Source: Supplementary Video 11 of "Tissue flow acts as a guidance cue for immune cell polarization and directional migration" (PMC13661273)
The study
The authors culture pieces of Xenopus laevis embryo containing the anterior ventral blood island, where EM cells (the first immune cells) originate, and ask what directs these cells as they disperse. Explants come from about stage 18 and contain ectoderm and mesoderm. They are plated on a fibronectin-coated dish, with the mesoderm at the centre and the ectoderm spreading around it.

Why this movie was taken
It is part of the tests for secreted chemical attractants. An explant was imaged for about 3 h in still medium, then the medium was slowly drained at 3 ml per hour to create a constant liquid flow that should wash such molecules away. Single panel: transmitted light in grey, EM-lineage cells labelled with fluorescent dextran in magenta. Printed clock 0 to 315 min, 64 frames, about 5 min apart. An asterisk beside the clock in the last frame probably marks the draining period, but the text does not define it. Flow direction is not stated. Scale bar 200 µm.

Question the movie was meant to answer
Does EM cell migration differ before and during draining of the medium, and if so in what way?

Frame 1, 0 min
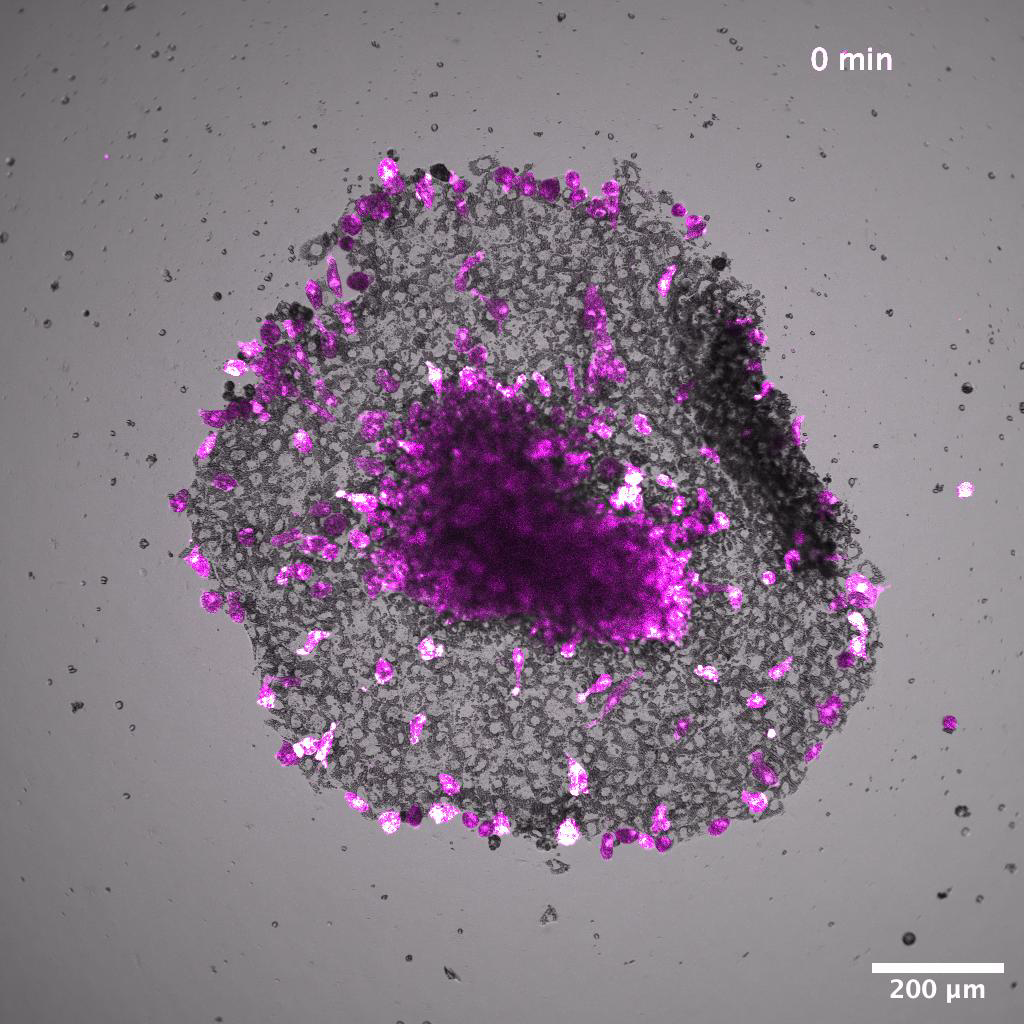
The explant rebuilds in a dish the setting in which embryonic myeloid cells first disperse. The ectoderm has spread over fibronectin as a thin, roughly round sheet about 1 mm across, and the mesoderm sits on its centre as a mass too thick to transmit much light. The dextran-labelled EM cells originate in that mesoderm; in the embryo, such cells leave the ventral blood island as individuals and spread beneath the ectoderm before a circulation exists.

Dispersal is already well under way at clock zero. Labelled cells still crowd the central mass, single cells are scattered over the sheet, and many others line its margin nearly all the way round. Some between centre and margin are drawn out into spindles or carry a long process, the shape of crawling cells, while others are rounded. Only a couple of labelled cells lie out on the bare dish, so the ectoderm edge probably holds or attracts them, though one frame cannot show motion.

Draining will test whether a soluble signal guides this spread. If a diffusible gradient is needed, flow should slow, disorient or skew the cells; if they follow local contact, matrix or mechanical cues, dispersal should continue. Matrix-bound attractants could survive such gentle flow.

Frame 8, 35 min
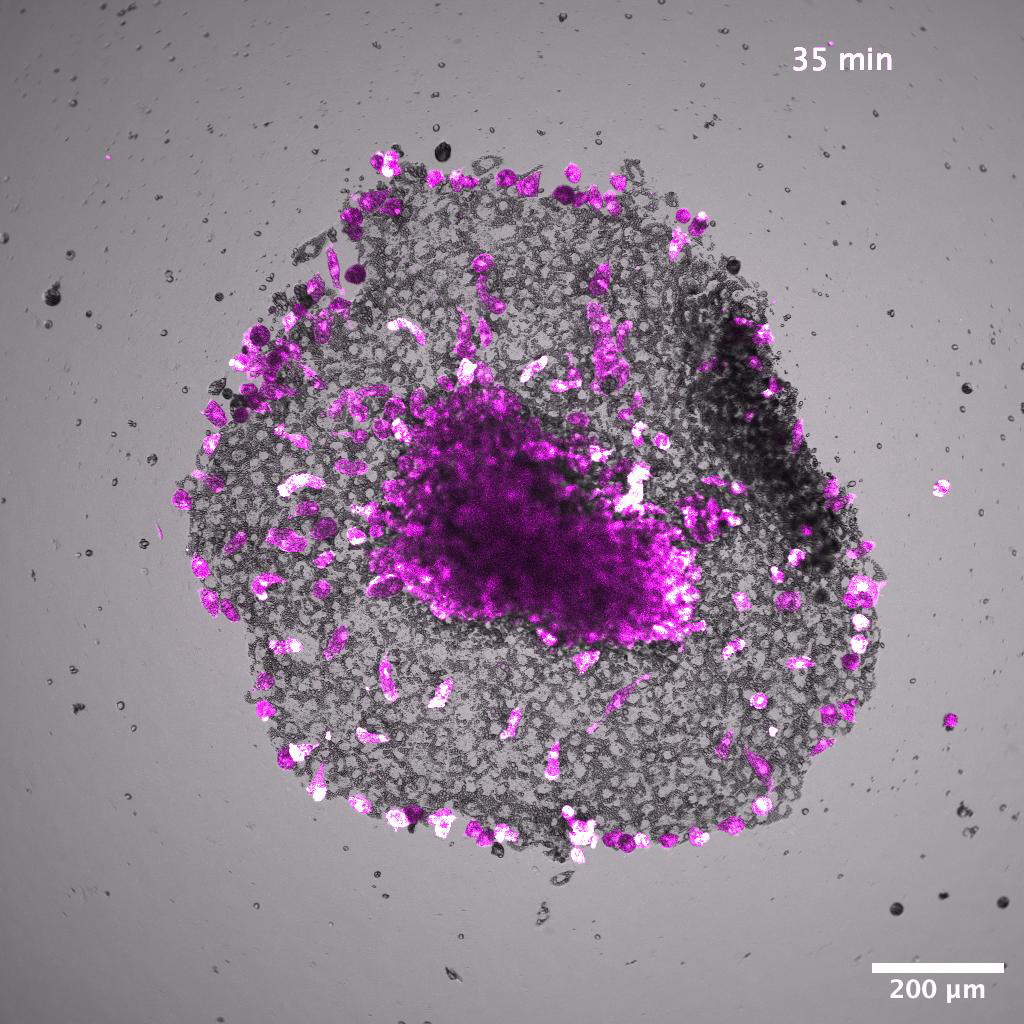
In still medium, EM cells crawl outward as individuals, and this gives the baseline for the draining test. Between the mesoderm and the ectoderm's near margin, three cells advance toward the edge by about 70, 85 and 140 µm in 35 minutes, roughly 2 to 4 µm/min, changing shape as they go. They are among the fastest: across the open sheet, labelled cells make a median net progress of only about 0.7 µm/min, with roughly 70% of steps directed away from the mesoderm. A fourth joins the margin by about 20 minutes and is still there at 35. The ectoderm outline barely changes, so the cells move relative to the sheet rather than being carried by its spreading.

Most margin cells stay along the rim, supporting retention there. Arrival and retention could reflect mutual repulsion in the crowded centre, an edge-derived cue, or random spread from a dense source followed by trapping; without flow, these remain unseparated.

One long spindle stays almost in place, so an elongated shape does not by itself show migration.

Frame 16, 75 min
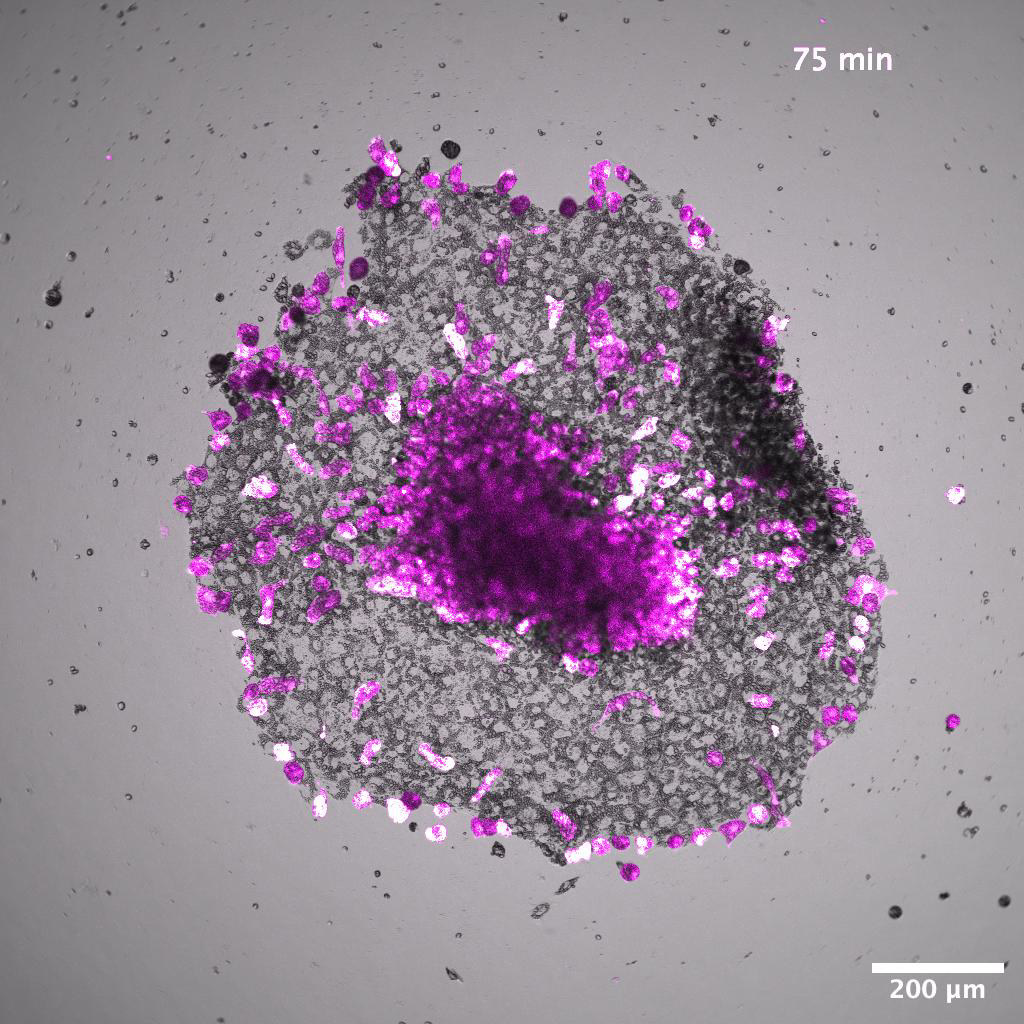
The mesoderm keeps feeding EM cells onto the ectoderm in still medium, most clearly on the side facing the thick, dark part of the sheet. There, a compact group loosens by about 50 minutes and by 75 has become many separate cells reaching toward the margin. This fits mutual repulsion, which spaces macrophages in Drosophila embryos, but loss of adhesion or an outward cue would look similar. The opposite flank releases few cells, so supply is uneven around the mesoderm.

Cells already on the sheet still head outward: two cover roughly 95 µm in 40 minutes, matching the earlier baseline, and one of them moves faster after about 60 minutes, so speed varies without flow.

Rim retention is strong but incomplete: one rounded cell appears just outside the margin by 60 minutes, whether by crawling or detachment. The long spindle only bends and extends, its far end staying put, as if anchored.

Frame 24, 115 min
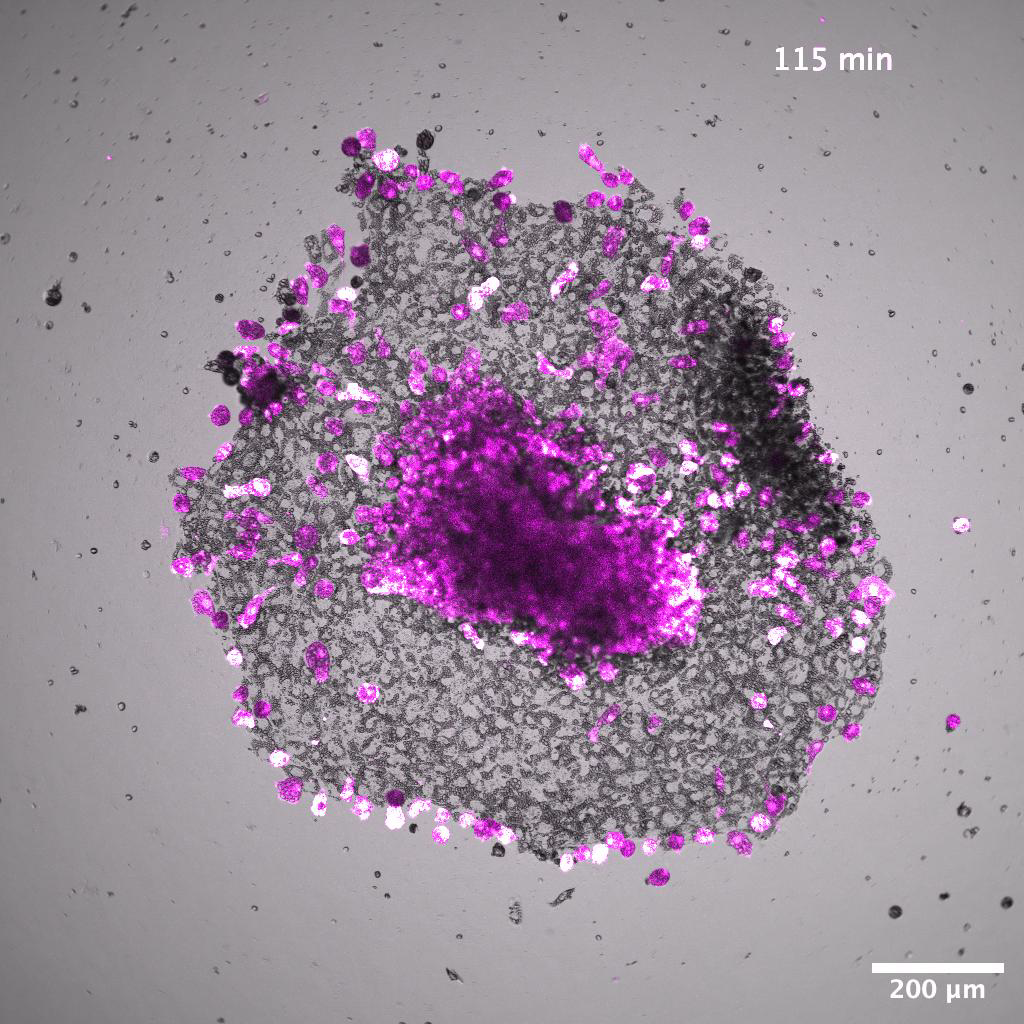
EM cells keep moving from the mesoderm to the ectoderm rim in still medium, and the poorly supplied flank now shows the balance between supply and trapping. Labelled cells on its open sheet roughly halve in number as the nearby margin gains cells, while the mesoderm edge releases almost no replacements. Few cells come back from the rim, and neighbours from the crowded flanks have not filled the space. That fits outward bias plus retention better than free random spread; repulsion in the dense regions could still contribute.

Opposite, a chain of touching cells sheds its leader by about 95 minutes. That cell travels roughly 85 µm outward in 40 minutes while the clump behind it stays, so dispersal probably depends on losing cell contacts. Beyond it, one rim cell stretches outward from its neighbours and by 115 minutes lies mostly on bare dish, so EM cells can leave the rim without any flow.

The long spindle breaks in two between 100 and 105 minutes: the larger part keeps one arm and the other arm is left as a small separate body, probably a fragment.

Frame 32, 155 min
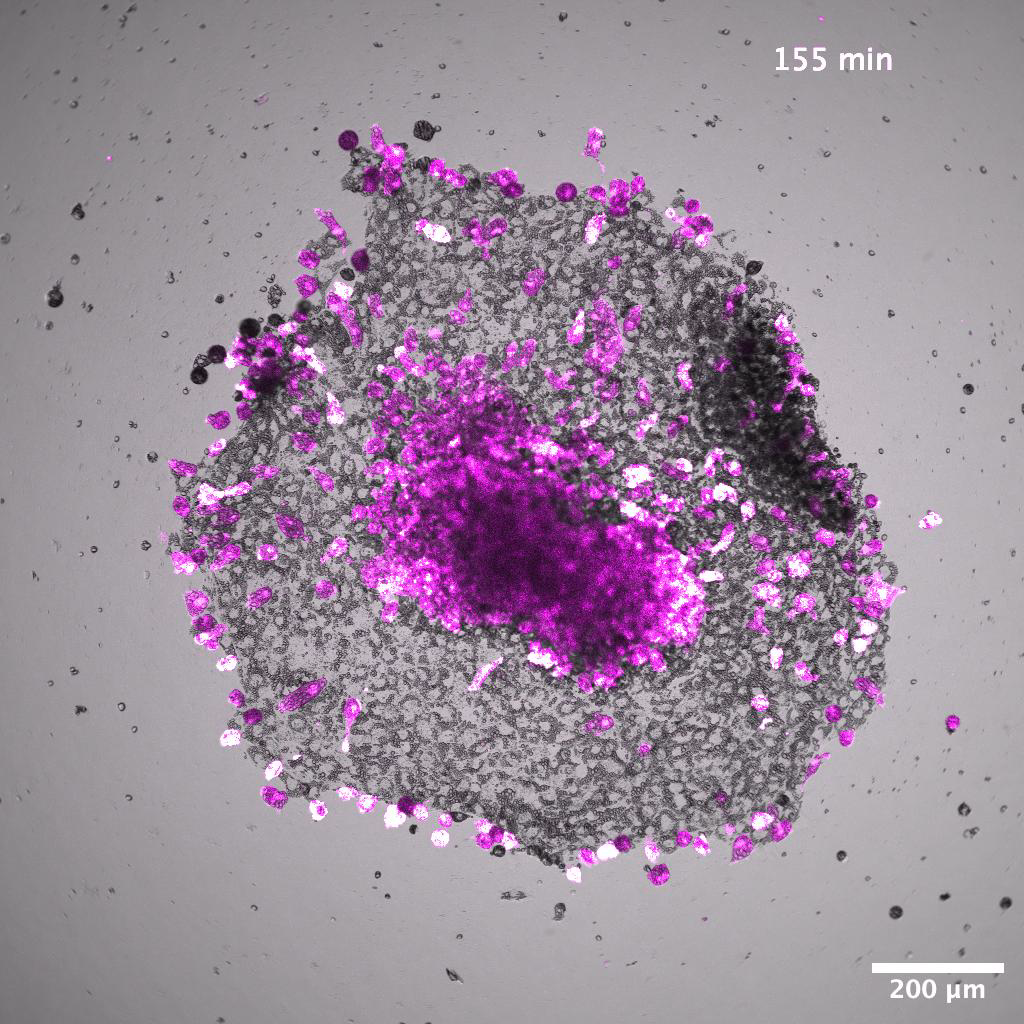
In still medium, the mesoderm itself is now coming apart into EM cells. Its lobe farthest from the thick ectoderm has thinned, and its edge resolves into many separate labelled cells, while the core stays opaque. This probably reflects loosening adhesion plus crowding, although flattening of the tissue could contribute.

Beyond that lobe, two bright cells travel outward about 90 and 120 µm in 40 minutes, matching the baseline. One of them rounds up briefly before elongating and reaching the outer sheet. A third bright cell touches a stationary cluster, then separates and continues outward beside it, so contact does not necessarily stop migration. The poorly supplied flank also releases an elongated cell, so its source is sparse rather than exhausted.

Off the sheet, one of the isolated cells on the bare dish shifts nearly 50 µm back toward the explant, while another stays put. A short-range ectodermal attractant could explain this, but one cell could equally be wandering.

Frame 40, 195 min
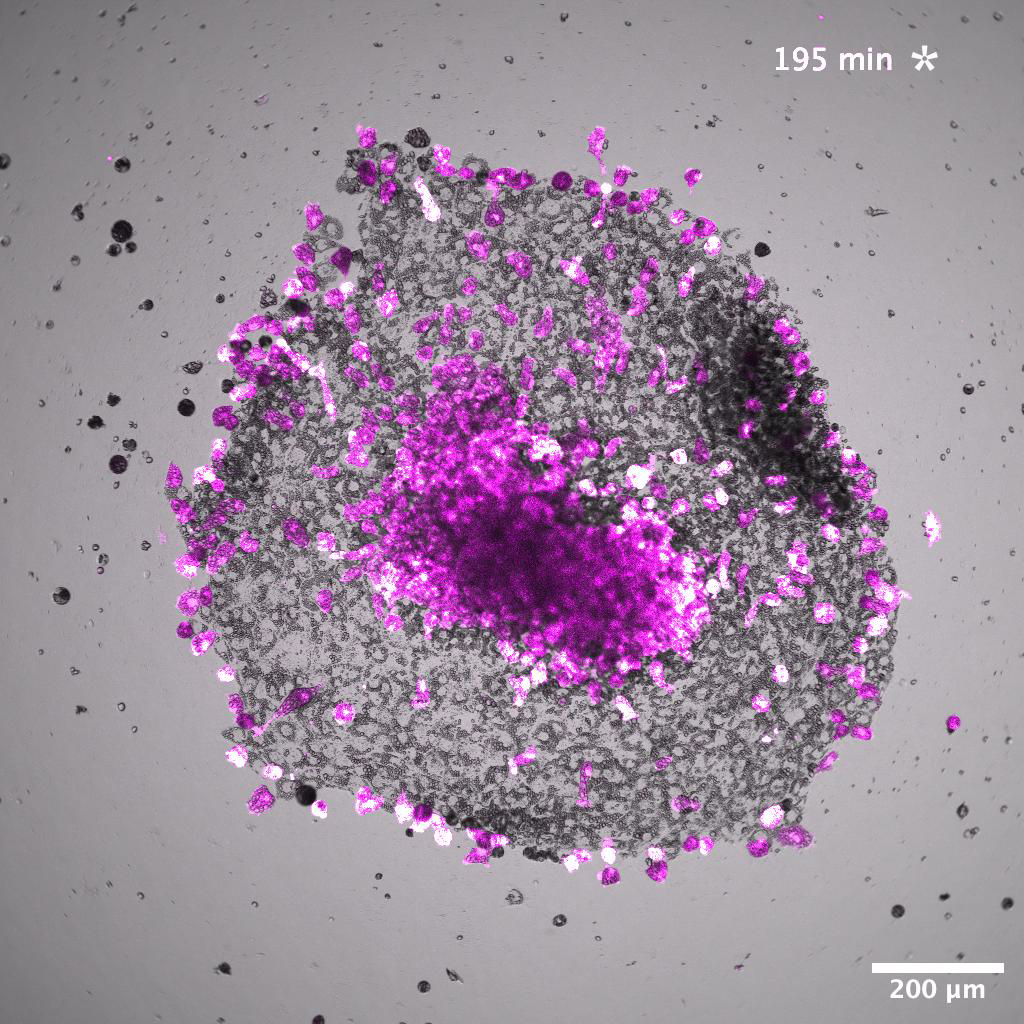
EM cells keep dispersing outward across what is probably the start of draining: the asterisk first appears at 170 min. Liquid movement has an independent sign slightly earlier. At 165 min the illumination dims briefly, as if the dish were being handled, and loose, unlabelled round bodies beside a rim clump have jumped across the bare dish and then settle. More come away at 180–195 min, as that clump loses its dense core. Labelled rim cells nearly all stay, so they are probably adhering actively rather than resting there.

The formerly poor flank refills. A bright cell leaves the mesoderm there at about 170 min and covers roughly 90–100 µm in the next 20 minutes, faster than any cell followed earlier. The larger part of the broken spindle, long nearly stationary, crawls about 80 µm outward. The elongated cell released just before draining instead goes back and rejoins the mesoderm.

Median speed and outward bias across the sheet stay as before, with no downstream skew. Spread on opposite sides argues against passive transport and favours local cues such as contact, crowding or matrix. Less than 30 minutes of flow may not yet have cleared a soluble attractant, especially close to the cells.

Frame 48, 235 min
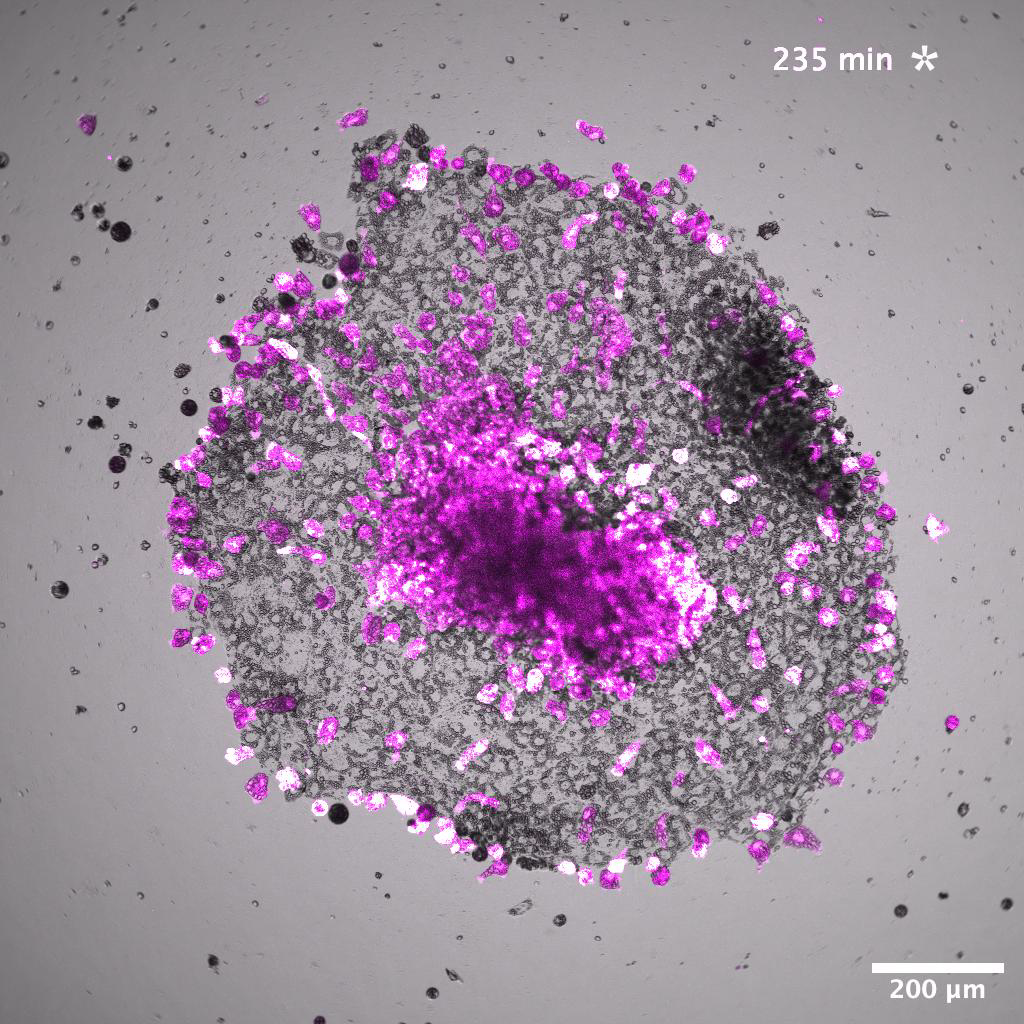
With draining on for over an hour, EM cells still crawl outward on opposite sides of the mesoderm at their still-medium pace. On the formerly poor flank, six cells advance about 70–145 µm in 35–40 minutes, one reaching the inner margin and elongating along it. Toward the opposite margin, a bright spindle covers roughly 60 µm. Across the sheet, median progress is about 0.65 µm/min, nearly the same as without flow. A soluble gradient reaching across the explant now looks less likely as the main guide, although molecules trapped beneath cells or bound to matrix could persist.

The poor flank's source is now clearly active: a tight cluster at the mesoderm edge loosens into separate cells, and the far lobe keeps fraying. Progressive loss of adhesion with repulsion between released cells would explain both, but is not shown directly.

The rim remains lined. The cell that had crawled off it before draining, still trailing a long process toward the rim, loses that process and rounds up by 205 min, and a second cell leaves the margin by about 225. Another labelled cell appears far from the explant between 200 and 205 min, then stays put, probably carried there by liquid before settling; crawling would be too slow.

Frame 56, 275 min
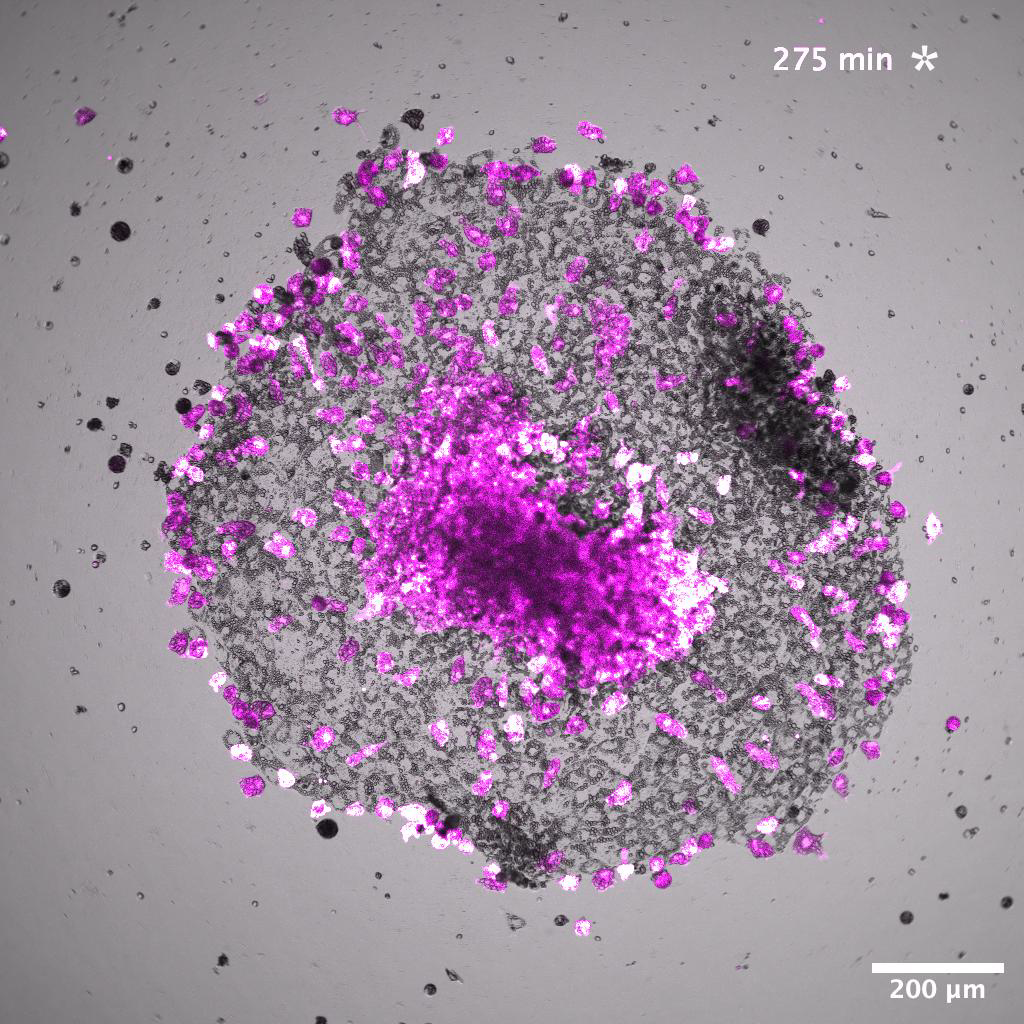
EM cells keep leaving the mesoderm and crawling outward after more than an hour and a half of probable draining. On the formerly poor flank, one spindle advances roughly 90–100 µm in 40 minutes and two others about 40–55 µm, overlapping the still-medium range, while the loosened cluster supplies several more separate cells. Toward the flank nearest the bright mesoderm tip, an elongated cell meets a rounded neighbour, then apparently passes it, so contact again does not stop travel.

The bright tip itself changes from a smooth edge to outward-pointing projections, as do cells facing the thick ectoderm. These are probably protrusions made before detachment, and they arise in several directions rather than one. That weakens a washable attractant further and favours repulsion or fixed local cues.

Liquid still moves: two settled unlabelled bodies are swept well over 100 µm across the dish between 250 and 270 min. Rim cells are not. Single EM cells appear just beyond the margin on opposite sides, and the one well clear of it by 270 min gets there in small steps with changing shape, so it probably crawls. At the poor flank's margin, the ectoderm gathers into a thick, dark patch. A second long spindle, near the rim clump that shed loose bodies, shortens by nearly half.

